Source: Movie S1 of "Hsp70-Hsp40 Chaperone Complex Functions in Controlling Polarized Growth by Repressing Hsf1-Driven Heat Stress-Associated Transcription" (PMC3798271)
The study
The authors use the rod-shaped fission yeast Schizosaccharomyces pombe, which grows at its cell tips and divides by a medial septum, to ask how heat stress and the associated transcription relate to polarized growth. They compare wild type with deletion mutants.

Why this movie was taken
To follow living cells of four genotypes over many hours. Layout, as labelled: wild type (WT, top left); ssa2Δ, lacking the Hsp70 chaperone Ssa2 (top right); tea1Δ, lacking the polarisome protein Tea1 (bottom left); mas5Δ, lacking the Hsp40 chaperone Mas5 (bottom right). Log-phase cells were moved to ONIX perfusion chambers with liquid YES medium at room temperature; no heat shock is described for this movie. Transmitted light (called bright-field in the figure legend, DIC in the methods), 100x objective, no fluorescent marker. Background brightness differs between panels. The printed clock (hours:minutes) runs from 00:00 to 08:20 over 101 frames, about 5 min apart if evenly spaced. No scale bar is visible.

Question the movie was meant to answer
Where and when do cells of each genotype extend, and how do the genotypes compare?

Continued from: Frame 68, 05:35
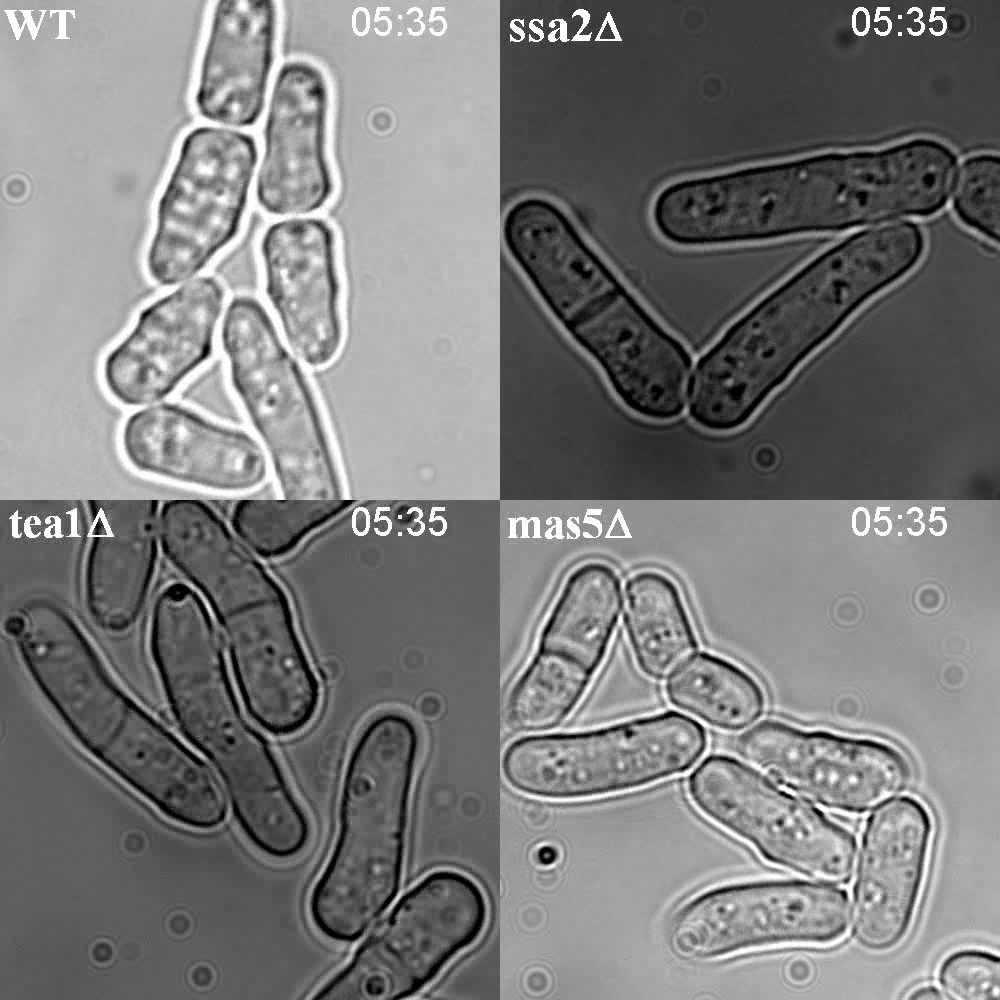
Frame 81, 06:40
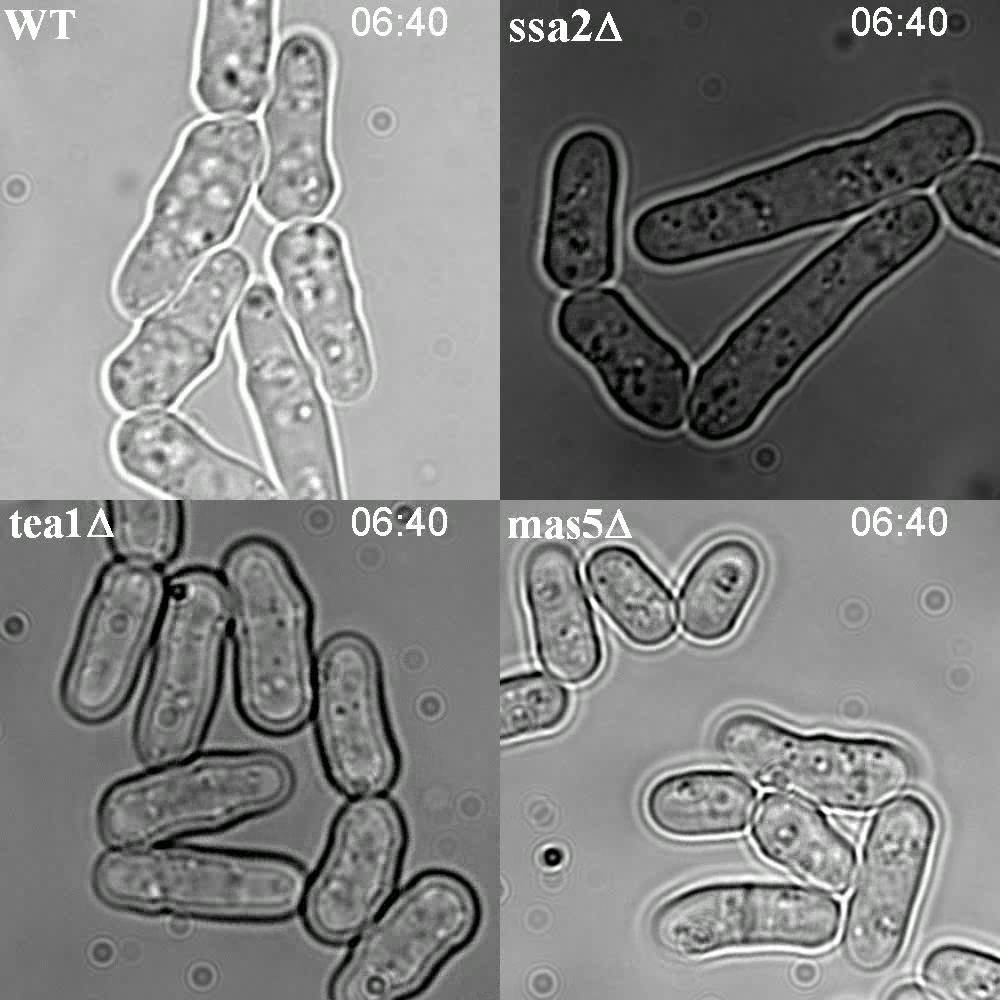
Wild-type cells have returned to growth after their division. The four fully visible daughters lengthen by roughly 25 to 35%, mainly at tips away from their sisters, while contact ends hold nearly still, again fitting old-end growth before NETO. The long right-hand lower cell, which did not divide with the others, still shows no septum within view.

tea1Δ instead divides repeatedly. The bent upper cell splits by 05:55, and one daughter swings down beside the other by 06:10. The middle cell has a septum by 05:50 and splits by 06:05; its daughters then fold almost parallel. The right-hand cell, septated by 05:55, splits by 06:15. The folding is rotation, but both middle daughters also lengthen afterwards. The septated left cell leaves the field by 05:50.

The septated ssa2Δ cell splits by 05:50, but its presumed sister extends by only about 13%, mostly at its free tip, and remains unseptated. Such long undivided cells suggest delayed division as well as slow growth.

mas5Δ continues dividing short: one pair separates by 05:40, another cell splits by 06:10, and the lowest has a septum by 06:30. Two unseptated neighbours gain about 15%, each at one tip while its other end holds still. Thus mas5Δ and ssa2Δ both grow slowly, largely from one end, but differ in cell size at division.

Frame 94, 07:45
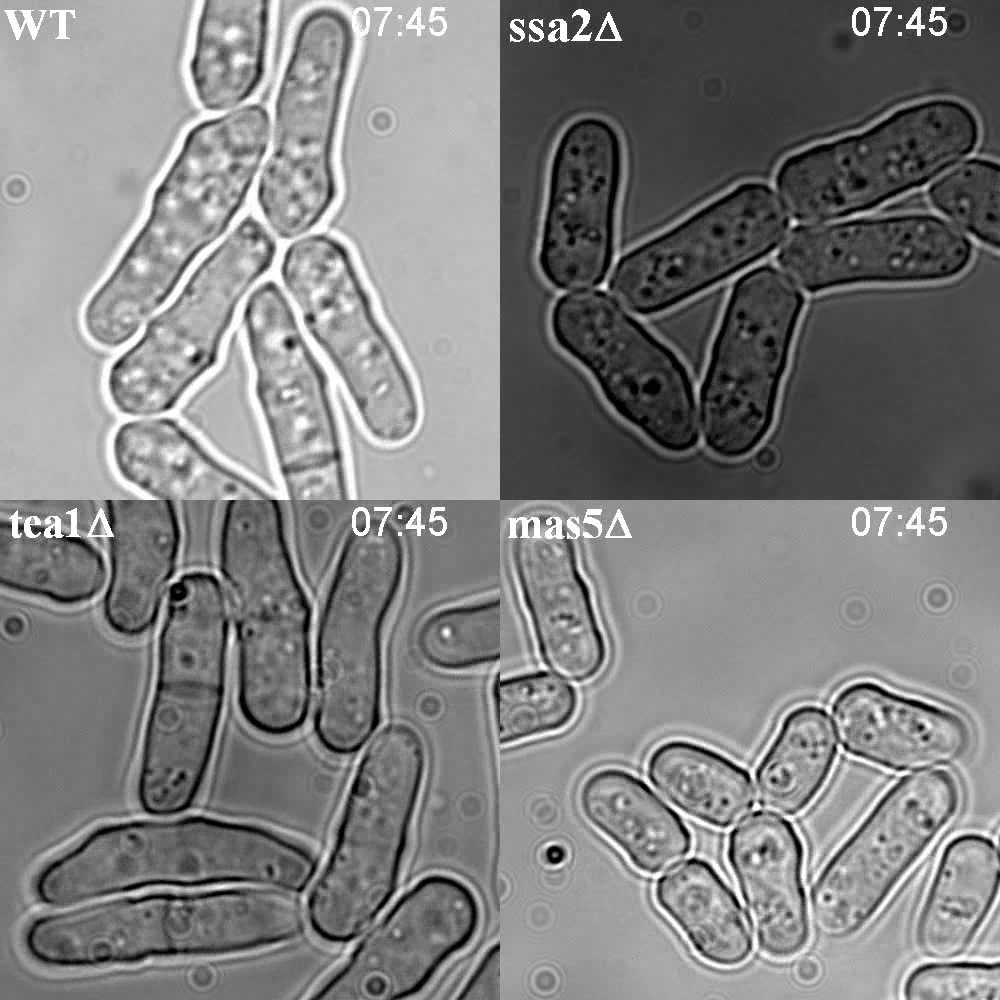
The long ssa2Δ cells finally divide. The right-hand one has a faint septum at 06:45 and splits by 07:15; the upper one has a septum by 07:00 and splits by 07:25. They went roughly 6.5 to 7 h without a septum, against about 2.5 to 3 h for most wild-type cells, which supports delayed division. One daughter hinges aside, while the older, shorter daughters lengthen only about 10%.

The wild-type contrast is not absolute. The right-hand lower cell, born about 02:25, reaches septation only now, faintly at 07:35 and distinctly by 07:40, after growing past the field edge. The other daughters extend by some 20 to 30%, mainly at tips away from their sisters.

The right-hand tea1Δ sisters show opposite choices again: the lower advances from its septum-derived end and pushes the upper along, while the upper adds length at its far end. The cell beside the particle grows at its lower end, then septates by 07:35. The folded pair lengthens, one bowing, perhaps through misdirected growth or crowding.

mas5Δ still divides short: the lowest cell splits by 06:50, and another septates by 07:05 and splits by 07:30.

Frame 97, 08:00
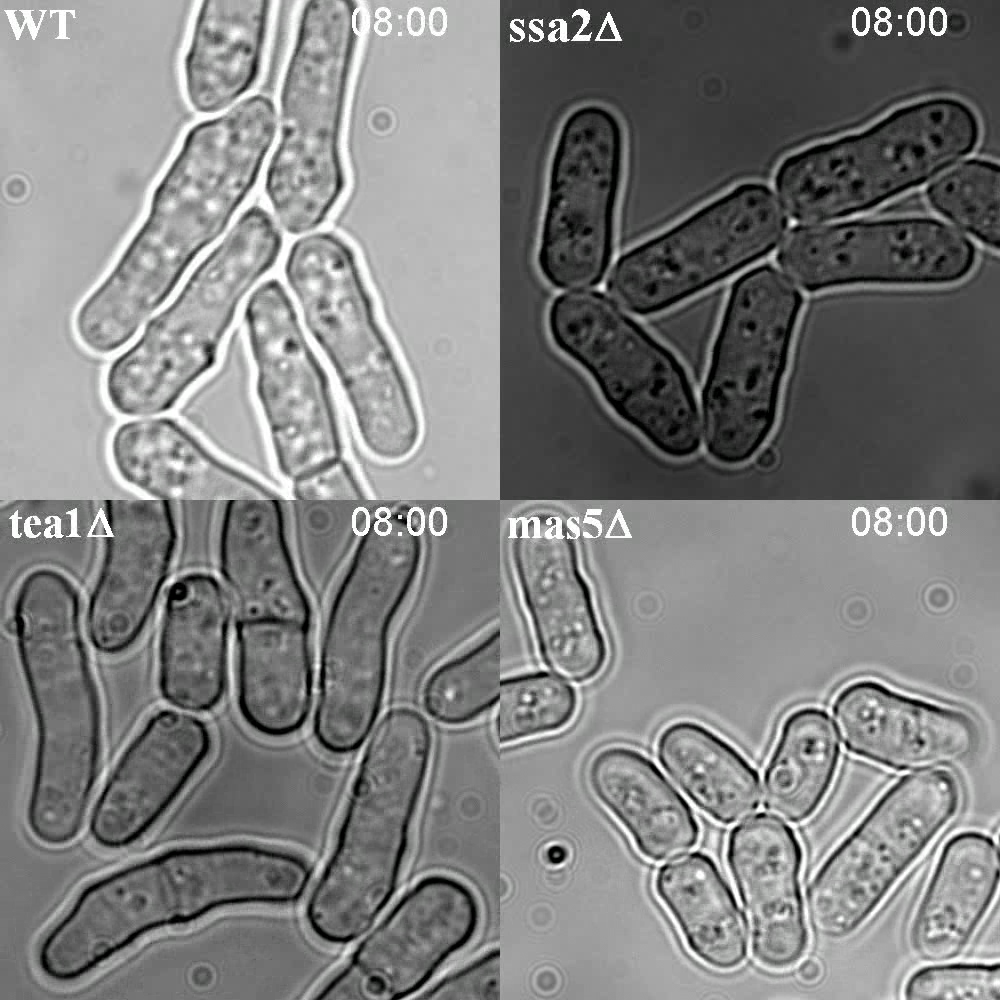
Tea1Δ is again dividing and releasing daughters. The septated cell beside the particle splits by 07:50, about 15 minutes after its septum appeared. Its lower daughter is pushed outward, then swings about 30° by 08:00, which is end rounding and hinging rather than growth. Its neighbour's septum is faint at 07:50 and distinct by 07:55.

The lower partner of the folded tea1Δ pair also septates, but leaves by 08:00. The bowed cell stays curved without it, so its bend is probably built into the wall rather than an elastic response to crowding; its faint mid-cell line may be a septum. The long cell at the left edge swings into view without dividing.

Wild-type cells lengthen by about 7%, with small advances at both ends of some cells, compatible with bipolar growth after NETO. The edge cell's lower daughter hinges aside. In ssa2Δ, one free tip advances clearly while most cells barely lengthen. mas5Δ cells mainly shift and tilt, with little measurable extension.

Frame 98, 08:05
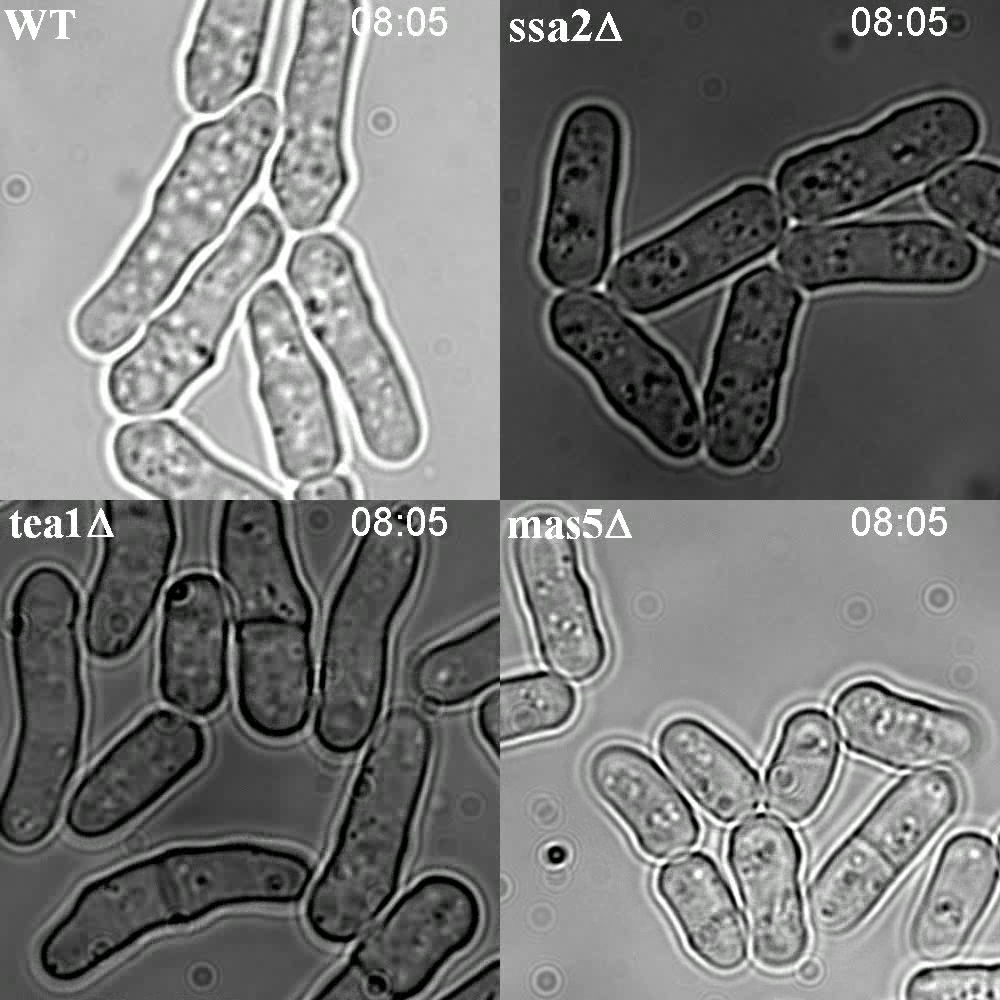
The curved tea1Δ cell is now clearly dividing: its faint mid-cell line has become a distinct septum across the bend, so loss of Tea1 and an abnormal shape still allow roughly medial septation here. The recently freed lower daughter beside the particle pivots another 10° or so around its contact with its sister. The long left-edge cell tilts with it, its lower end moving away while its upper end nearly holds still. The daughter probably pushes it, so this is displacement, not tip growth. Their septated neighbour still shows no clear cleft.

In mas5Δ, the longest visible cell has a septum near mid-cell, not evident at 08:00. Assembly probably began earlier and focus revealed it; division length evidently varies in this strain.

The wild-type edge cell goes further in separation: its straight septum line gives way to two rounded poles, about 25 minutes after its septum became distinct, probably through septum digestion and turgor. ssa2Δ shows no new septum or extension beyond focus error.

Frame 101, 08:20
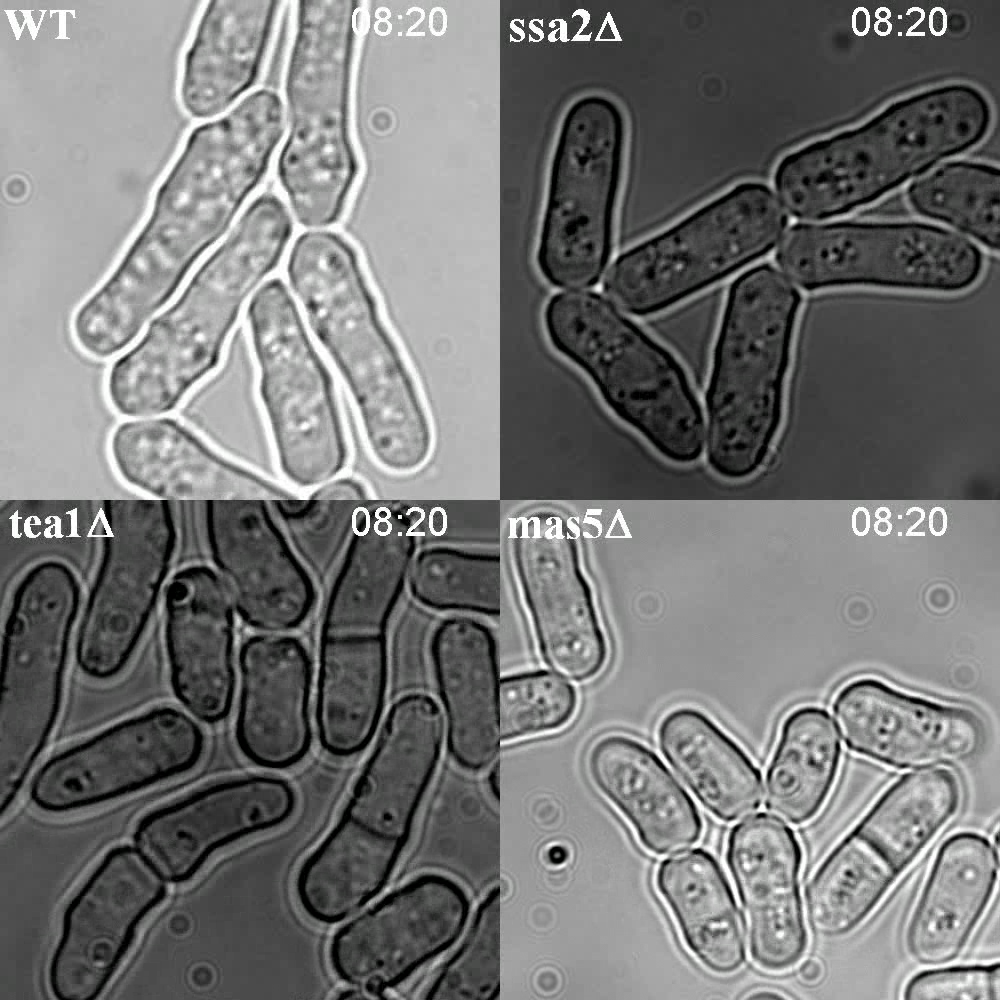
Tea1Δ ends the movie in a wave of division. The septated cell next to the particle-bearing one separates by 08:10, about 20 to 25 minutes after its faint septum, and its flat septum gives way to two rounded poles. Two long neighbours then build near-medial septa, one detectable by 08:10 and the other by 08:15. The curved cell notches at its septum by 08:20. Most of its 20 to 25° turn is shared by both daughters, so flow or loss of contact probably rotated the pair, with only slight hinging. The daughter beside the particle pivots further.

Wild type and ssa2Δ instead extend modestly, roughly 3 to 6% in cells with clear tips, without new septa. The left-hand upper wild-type cell is now about a quarter longer than its mother was at septation, so wild-type division size also varies. The mas5Δ septum sharpens but remains uncleft, while its neighbours barely lengthen.

Overall, tea1Δ loses bipolarity but not growth capacity or medial division. ssa2Δ and mas5Δ extend slowly, largely from one end; ssa2Δ divides late and mas5Δ often short. These few cells cannot show whether altered Hsf1 activity or another folding defect causes either chaperone phenotype.

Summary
Fission yeast alternate polarised tip growth with medial division: secretion and turgor extend the ends, then wall building moves to the septum. By 00:50, wild-type cells lengthened mainly at presumed old ends, with advance at both ends of one cell by 02:00. They septated around 02:00–02:15, and three of four daughters again at 04:45–05:05, separating by 05:25. The fourth septated only at 07:35–07:40, about five hours after its birth.

tea1Δ cells divided early (septa 00:30–00:40), then grew vigorously from one end each, some bending (03:05), and kept building near-medial septa through 08:20. ssa2Δ free tips advanced slowly. One of the initial pair septated at 05:25–05:35, and two long cells at 06:45–07:00, splitting by 07:25. mas5Δ cells lengthened slowly, mostly at one tip, yet divided repeatedly, often short.

Released daughters in several strains pivoted or were pushed aside, probably as turgor rounded the new ends. This displacement is distinct from growth. No strain lost its rod form or its ability to divide.

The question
The movie answers this partly. Wild type starts at one end and later grows at both (00:50, 02:00, 03:25–04:30). tea1Δ extends fast but from one end (03:05, 05:00–05:35). ssa2Δ extends at free tips while contact ends stay nearly fixed from 00:00 to 05:35, so growth is largely monopolar; this is clear. Resident mas5Δ cells also extend mainly at one tip from 02:20 to 06:40, clearly in two cells and less so where neighbours shift. From 03:25 to 04:30, wild type gained 35–45%, ssa2Δ 10–17% and mas5Δ about 15–20%. A growing ssa2Δ tip moved at roughly two-thirds to three-quarters of a wild-type tip's speed and a mas5Δ tip at about half, so the missing second growing end accounts for part of the slow elongation. Few related cells, focus shifts, unknown end histories and unsynchronised cycles limit comparison. Without heat or an Hsf1 readout, the movie cannot link growth to stress transcription.

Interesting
1. Several tea1Δ sister pairs choose opposite ends: one daughter grows at its old end, the other at its septum-derived end (01:05–03:05, 07:45). This matches the reported rule that a tea1Δ old end with no growth history fails to grow (PMC13741952). One mas5Δ daughter instead grows at an end that hardly advanced in its mother (02:20–06:40), so its one-ended growth may arise differently. Confidence is good for tea1Δ, low for mas5Δ. Birth-scar staining with CRIB-GFP (an active Cdc42 reporter) over two generations would test this.

2. ssa2Δ and mas5Δ both grow slowly, but mas5Δ septates at about 70–80% of the usual wild-type septation length here, whereas two of three ssa2Δ cells reach about 130–145% and the third matches wild type. The two chaperones may affect size control differently, perhaps through Wee1 or Cdc25. One wild-type cell also divided late and long, so confidence is moderate for the difference and low for the mechanism. Calibrated septation lengths in many cells, with *hsf1*, *wee1* and *cdc25* genetic tests, would help.

3. Daughter release may be one-sided, with hinging (tea1Δ 00:55, wild type 05:10), or nearly even (wild type 05:15). Uneven septum-edge digestion could explain this, but flow and neighbours may contribute; confidence is low. Imaging tagged Eng1 and Agn1 with flow stopped, or altering osmolarity, would separate these causes.

